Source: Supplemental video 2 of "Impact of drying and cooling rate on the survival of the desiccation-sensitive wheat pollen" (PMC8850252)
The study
The authors dry mature wheat pollen slowly in room air or quickly in a stream of dry air, cool and rewarm it at different rates, and measure water content, viability, thermal behaviour and visible changes in the grains.

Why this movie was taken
It is one of a set combining three drying states (fresh, partly dried, fully dried) with two cooling/warming rates. This file is the partly dried, slow-rate case: pollen of wheat line TRI 3633, fast-dried for 5 min (about 0.91 mg water per mg dry weight), dusted on a glass plate in a temperature-controlled stage on a light microscope. No stain or fluorescent marker is described. Single panel. The stage goes from 0 to −40 °C and back at 1 °C per min; the set-up lists one time-lapse frame per 5 s. The red print gives the phase (cooling or heating) and the temperature, not the time. Playback repeats many frames. No scale bar is visible in the two frames supplied.

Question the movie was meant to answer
Do the grains and their surroundings change in appearance during slow cooling and rewarming, and if so, how and at what temperatures?

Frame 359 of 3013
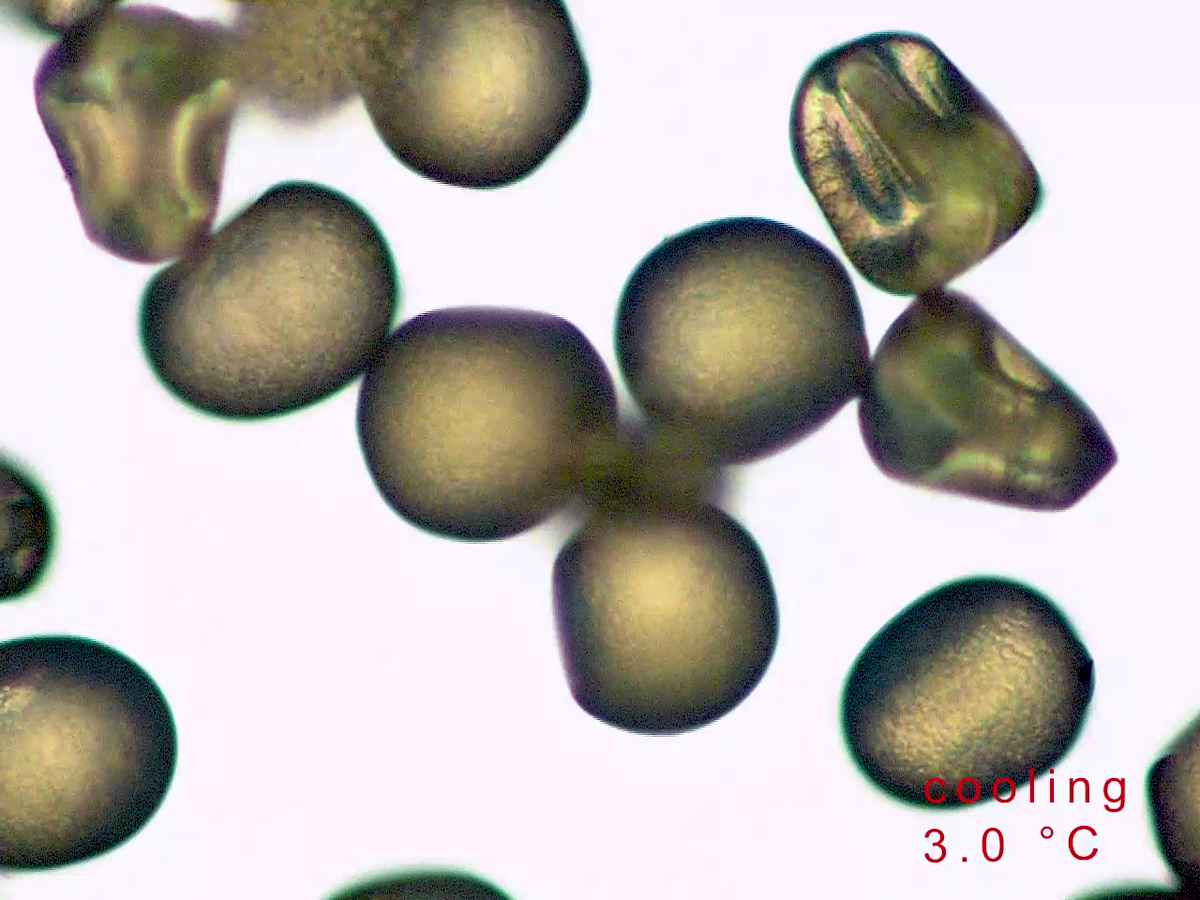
Each body here is a mature wheat pollen grain: a vegetative cell packed with starch and carrying two sperm cells, enclosed in a thin wall with a single pore. On a stigma the grain would take up water and push a pollen tube out through that pore to deliver the sperm. Wheat pollen is shed wet and, unlike many other pollens, is known to tolerate drying poorly. Yet any freezable water it keeps can form damaging ice, so partial drying is a compromise. Cooling will probe whether the remaining water, about 0.91 mg per mg dry weight, freezes inside the grains, leaves them as vapour or ice, or stays supercooled.

At 3.0 °C and still cooling, ice is not yet possible, and the clear glass between grains shows no frost. Most grains remain plump, with a dense, finely granular interior that probably reflects light scattering by packed starch. Several have a flattened or indented side, consistent with the flexible wall following a cell that has lost volume during drying. Three are angular, folded and translucent; they may be over-dried, or aborted grains with little starch. The population therefore enters the cold unevenly, and shape alone cannot tell us which grains are alive.

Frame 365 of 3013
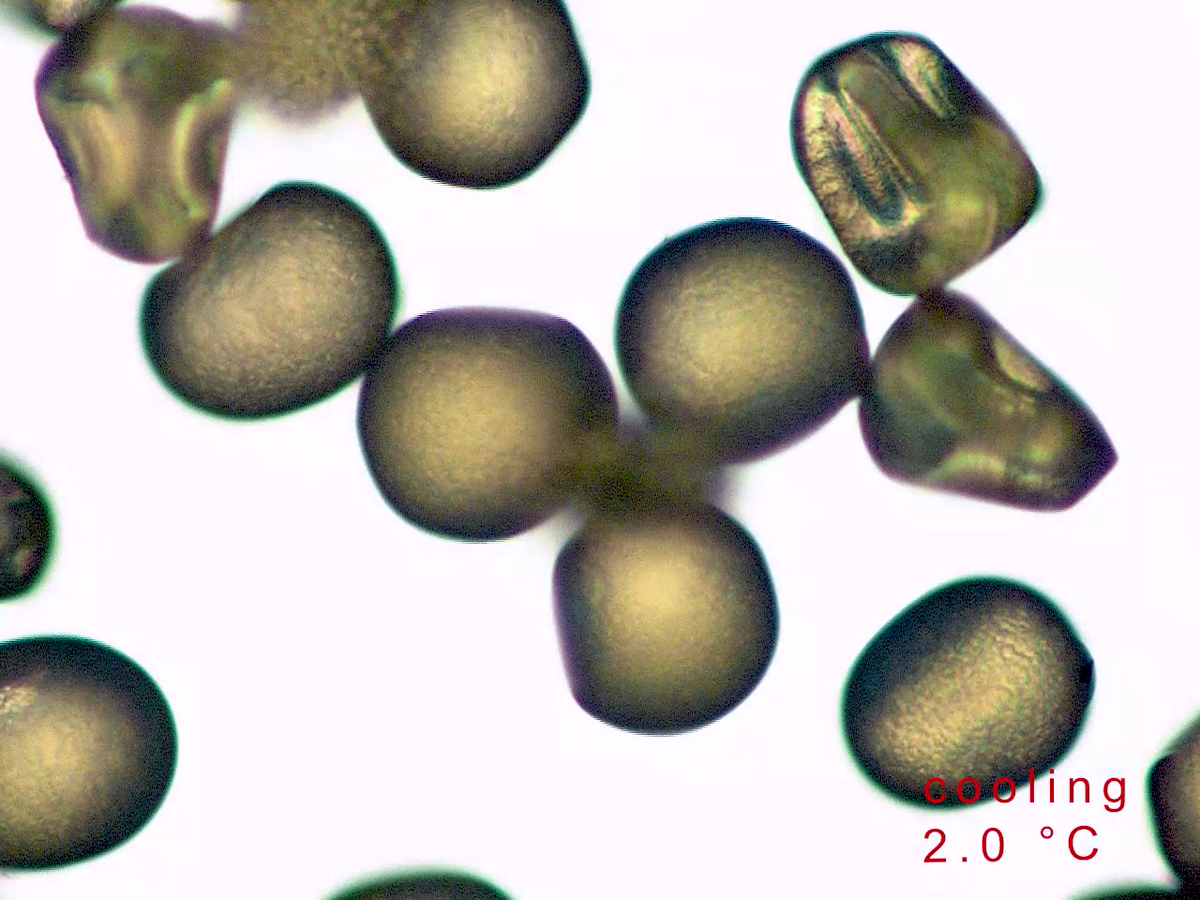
The grains held steady as the stage cooled from 3.0 to 2.0 °C. This took about a minute at the stated rate, but the temperature is falling several times faster per frame here than just afterwards, so the real interval may be only seconds. Plump grains kept their outlines, flattened sides and granular interiors, and the folded grains neither swelled nor collapsed further. Any water still evaporating from the grains is therefore too little to reshape them over this interval, though a small loss could go unseen. The folded grains also show no sign of taking water back up.

No ice is expected in the grains yet, because their water is still above its melting point and dissolved sugars and salts lower that point further. The glass between them also remains free of visible droplets or frost. Chilling is probably slowing metabolism and making membrane lipids less fluid, but unstained grains would not reveal either. This stretch serves as a baseline for judging any later darkening, shrinkage or frost.

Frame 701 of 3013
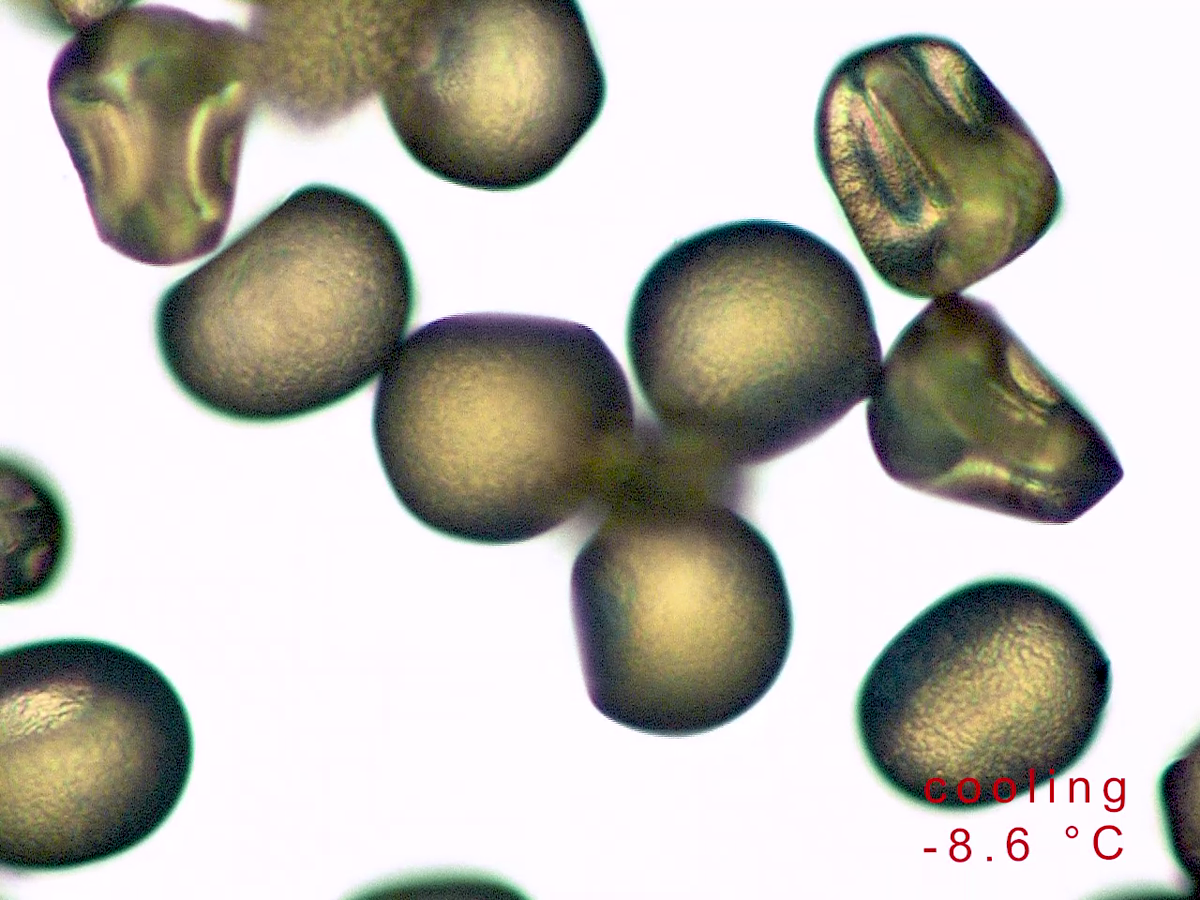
The grains are probably still losing water slowly while what remains stays unfrozen as the stage cools to −8.6 °C, about 10 minutes at the stated rate. Plump grains are deforming gradually: the indented grain's dent has broadened into a flat facet, a neighbour's flattened side has lengthened, and other grains show new dimples and coarser surface wrinkling. The flexible wall would buckle this way as the cell shrinks beneath it. Focus drift could sharpen the texture, but would not readily explain the altered outlines.

The reshaping shows no jump at 0 °C, which favours evaporation into the surrounding air over ice formation. No grain darkens abruptly, as internal ice often makes cells do, and the glass between them shows no frost. Water in the grains is therefore probably supercooled or, in the driest grains, still above its depressed melting point. Further drying would concentrate the cytoplasm and make freezing less likely, but survival cannot be read here.

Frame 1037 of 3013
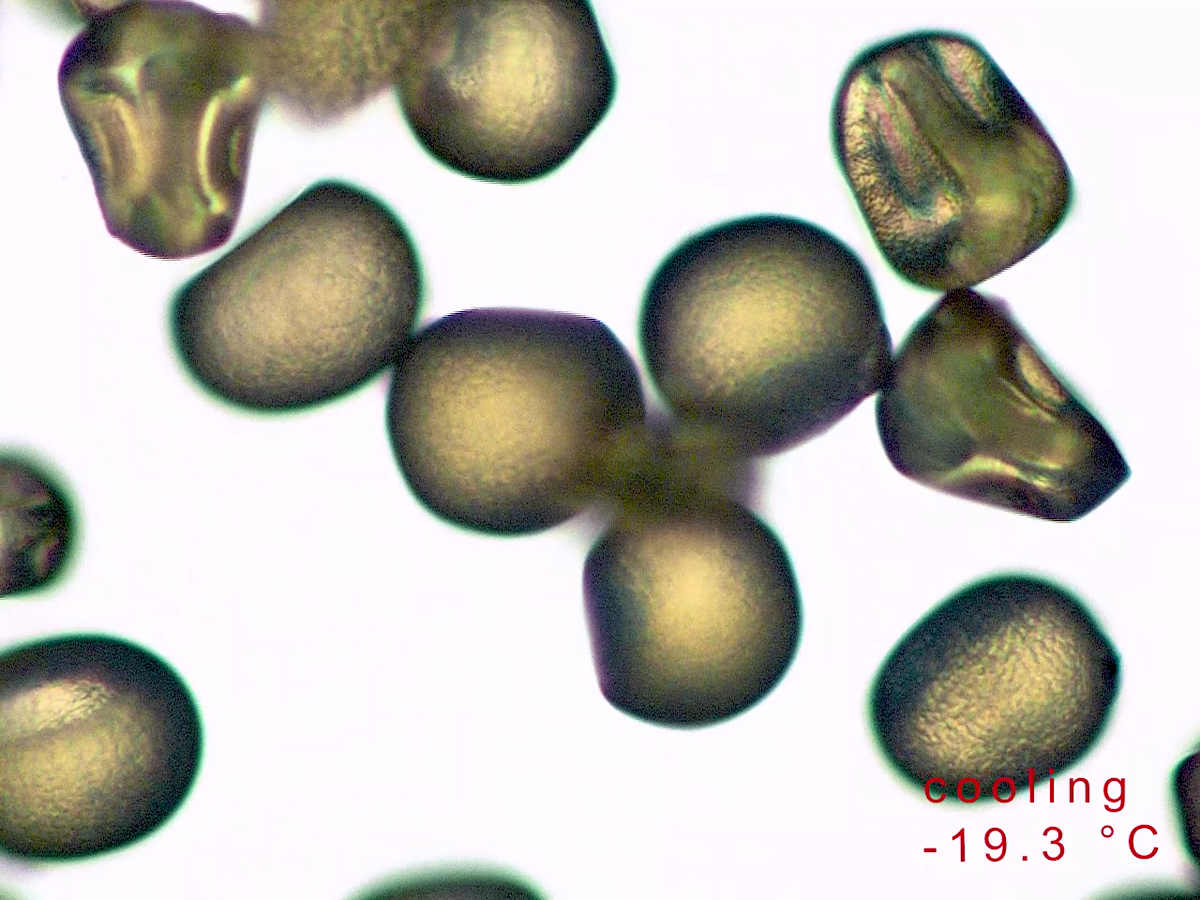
The grains pass from −8.6 to −19.3 °C, about 11 minutes at the stated rate, without any visible sign of freezing, while they go on denting slowly. The shaded dimple of one plump grain grows by about half, and the shaded facets of the round and indented grains spread too, at nearly the pace seen earlier. Outlines shrink by only 1 to 2%, but their edges also blur, so defocus could account for that small change more easily than for the new dents.

Continuing water loss is the likeliest cause, because the wall buckles where the cell beneath it shrinks. Water's vapour pressure falls severalfold between 0 and −20 °C, so loss alone should slow. The steady denting suggests that a wall already buckled gives way with less water loss, or that focus drift exaggerates the dents.

No grain darkens or swells abruptly, and no frost grows on the glass to seed ice in its neighbours. Water in the plump grains is now probably supercooled, with each grain a separate compartment needing its own nucleation event. The folded grains may hold too little freezable water to crystallise at all. Dense starch could still hide small ice crystals, so freezing cannot be excluded by appearance alone.

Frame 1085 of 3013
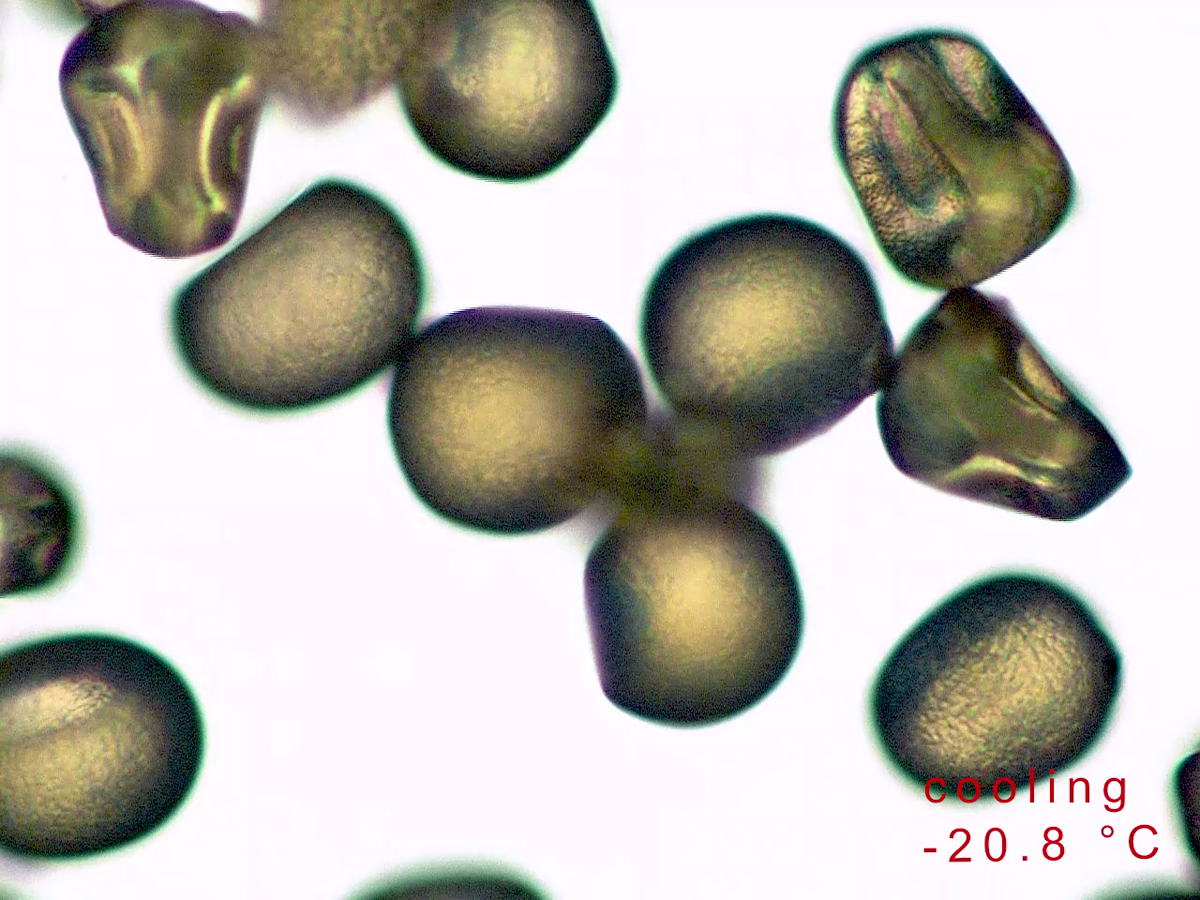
The grains pass from −19.3 to −20.8 °C, about a minute and a half at the stated rate, with no visible response. Plump grains keep their facets, dimples and granular texture, folded grains keep their creases, and the slight shift is shared by the whole field, so it is stage drift rather than shrinkage. Any water loss is too slow to reshape the wall visibly over so short an interval.

No single grain flashes dark or swells, and no frost spreads from one grain to a touching neighbour. If the water is still liquid, the plump grains probably lack effective ice nucleators at this temperature, and their concentrated sugars and proteins both lower the melting point and slow crystal growth. Homogeneous nucleation in pure water needs roughly −38 °C, and solutes push it lower, so supercooling remains plausible. Ice hidden among the starch granules is still not excluded.

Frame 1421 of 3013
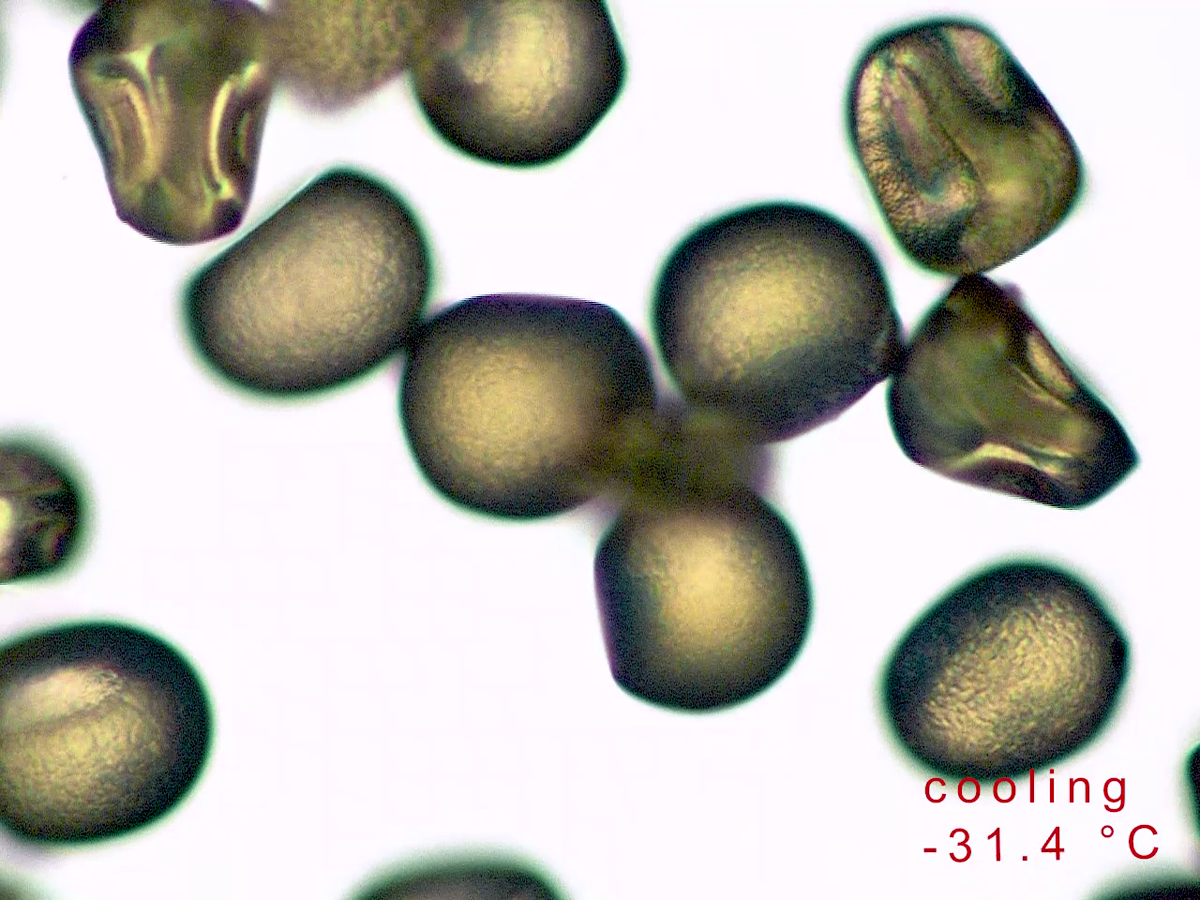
The grains pass from −20.8 to −31.4 °C, about 11 minutes at the stated rate, with no visible freezing event. Plump grains keep their granular interiors and folded grains keep their creases, while existing dimples and facets on plump grains appear to go on deepening slowly. Outlines tighten by 1 to 2%, but their edges blur as well, so that tightening is probably defocus and is poor evidence of water loss. The spreading dents suggest that some water still leaves, though defocus could enlarge them as well.

No frost surrounds the grains, so nothing suggests that external ice is drawing water from them, as happens when cells freeze in a liquid medium. Any ice would probably have to nucleate within each grain, and none darkens or bulges. At a mean of 0.91 mg water per mg dry weight, the plump grains probably hold freezable water well below its melting point. Their concentrated cytoplasm is presumably becoming very viscous, which slows crystal growth, but is probably too wet to form a glass yet unless ice has removed water. Small crystals among the starch granules remain possible; calorimetry could distinguish these states better than appearance.

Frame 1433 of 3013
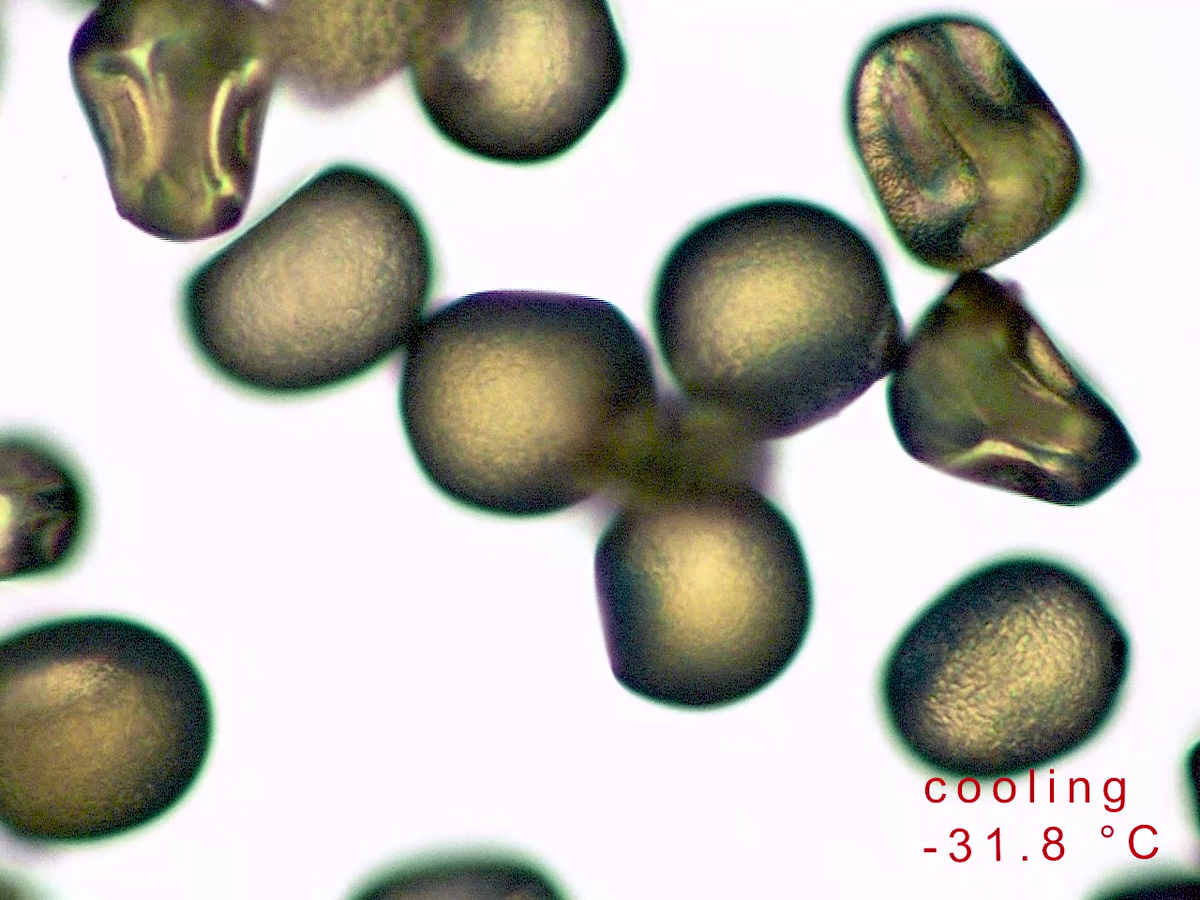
One plump grain has probably just frozen inside. Between −31.4 and −31.6 °C, about 12 seconds at the stated rate, its interior darkens abruptly, its granular texture fades and its crease blurs. The change persists at −31.8 °C. Many small ice crystals scattering light would look like this. The outline stays sharp and nearly unchanged, and neighbouring grains keep their brightness, which argues against water loss, defocus or lamp variation.

This supports deep supercooling in at least this grain: once a nucleus appears, ice spreads through its remaining liquid within seconds, although growing solute concentration should leave some unfrozen. This grain touches no visible neighbour, there is no frost on the glass, and the other plump grains remain unchanged, consistent with independent nucleation. It also shows that starch need not mask freezing, so the unchanged grains are more likely still unfrozen. In other cells, internal ice often ruptures membranes; whether this grain is killed cannot be seen.

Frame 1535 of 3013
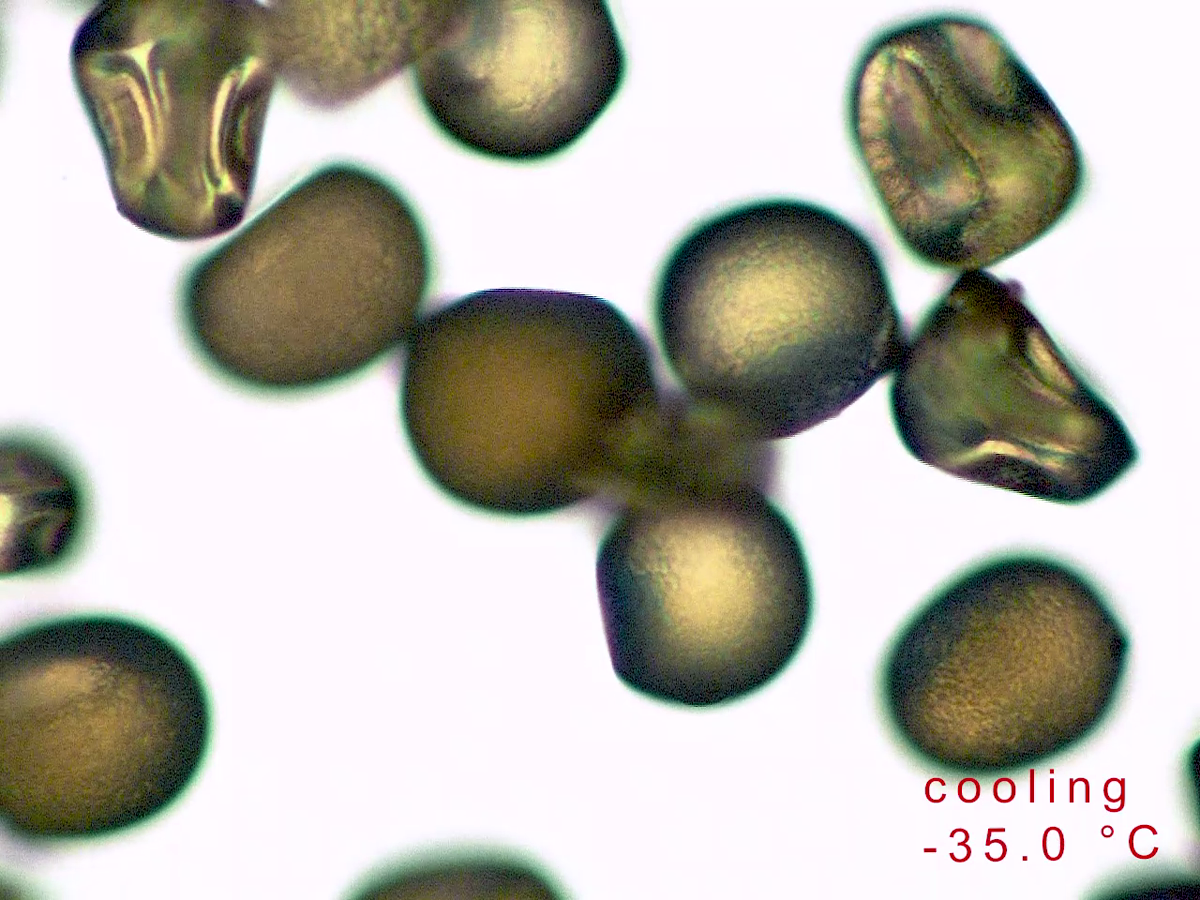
Four more grains probably freeze internally, one at a time. A grain cut off by the field edge abruptly transmits less short-wavelength light between −31.9 and −32.1 °C, like the grain before it. The flat-faced grain beside the folded one then darkens between −32.3 and −32.7 °C, an isolated grain between −32.7 and −33.3 °C, and the faceted grain between −33.3 and −33.8 °C. Each fully visible one stays dark with its outline almost unchanged, as expected if ice forms from water already inside. After its sudden step, each goes on dimming slowly, most clearly the faceted grain, so ice formation or crystal rearrangement probably continues after the first burst. Some wrinkles persist, probably because they belong to the wall while the ice scatters light beneath it.

The faceted grain appears to touch the flat-faced one yet stays bright for nearly a minute after it freezes. Ice therefore does not pass readily between them, though delayed seeding is possible; the isolated grain must have nucleated alone. Three plump grains remain bright at −35.0 °C, perhaps because they are drier or lack effective nucleators. The folded grains do not change, consistent with little freezable water.

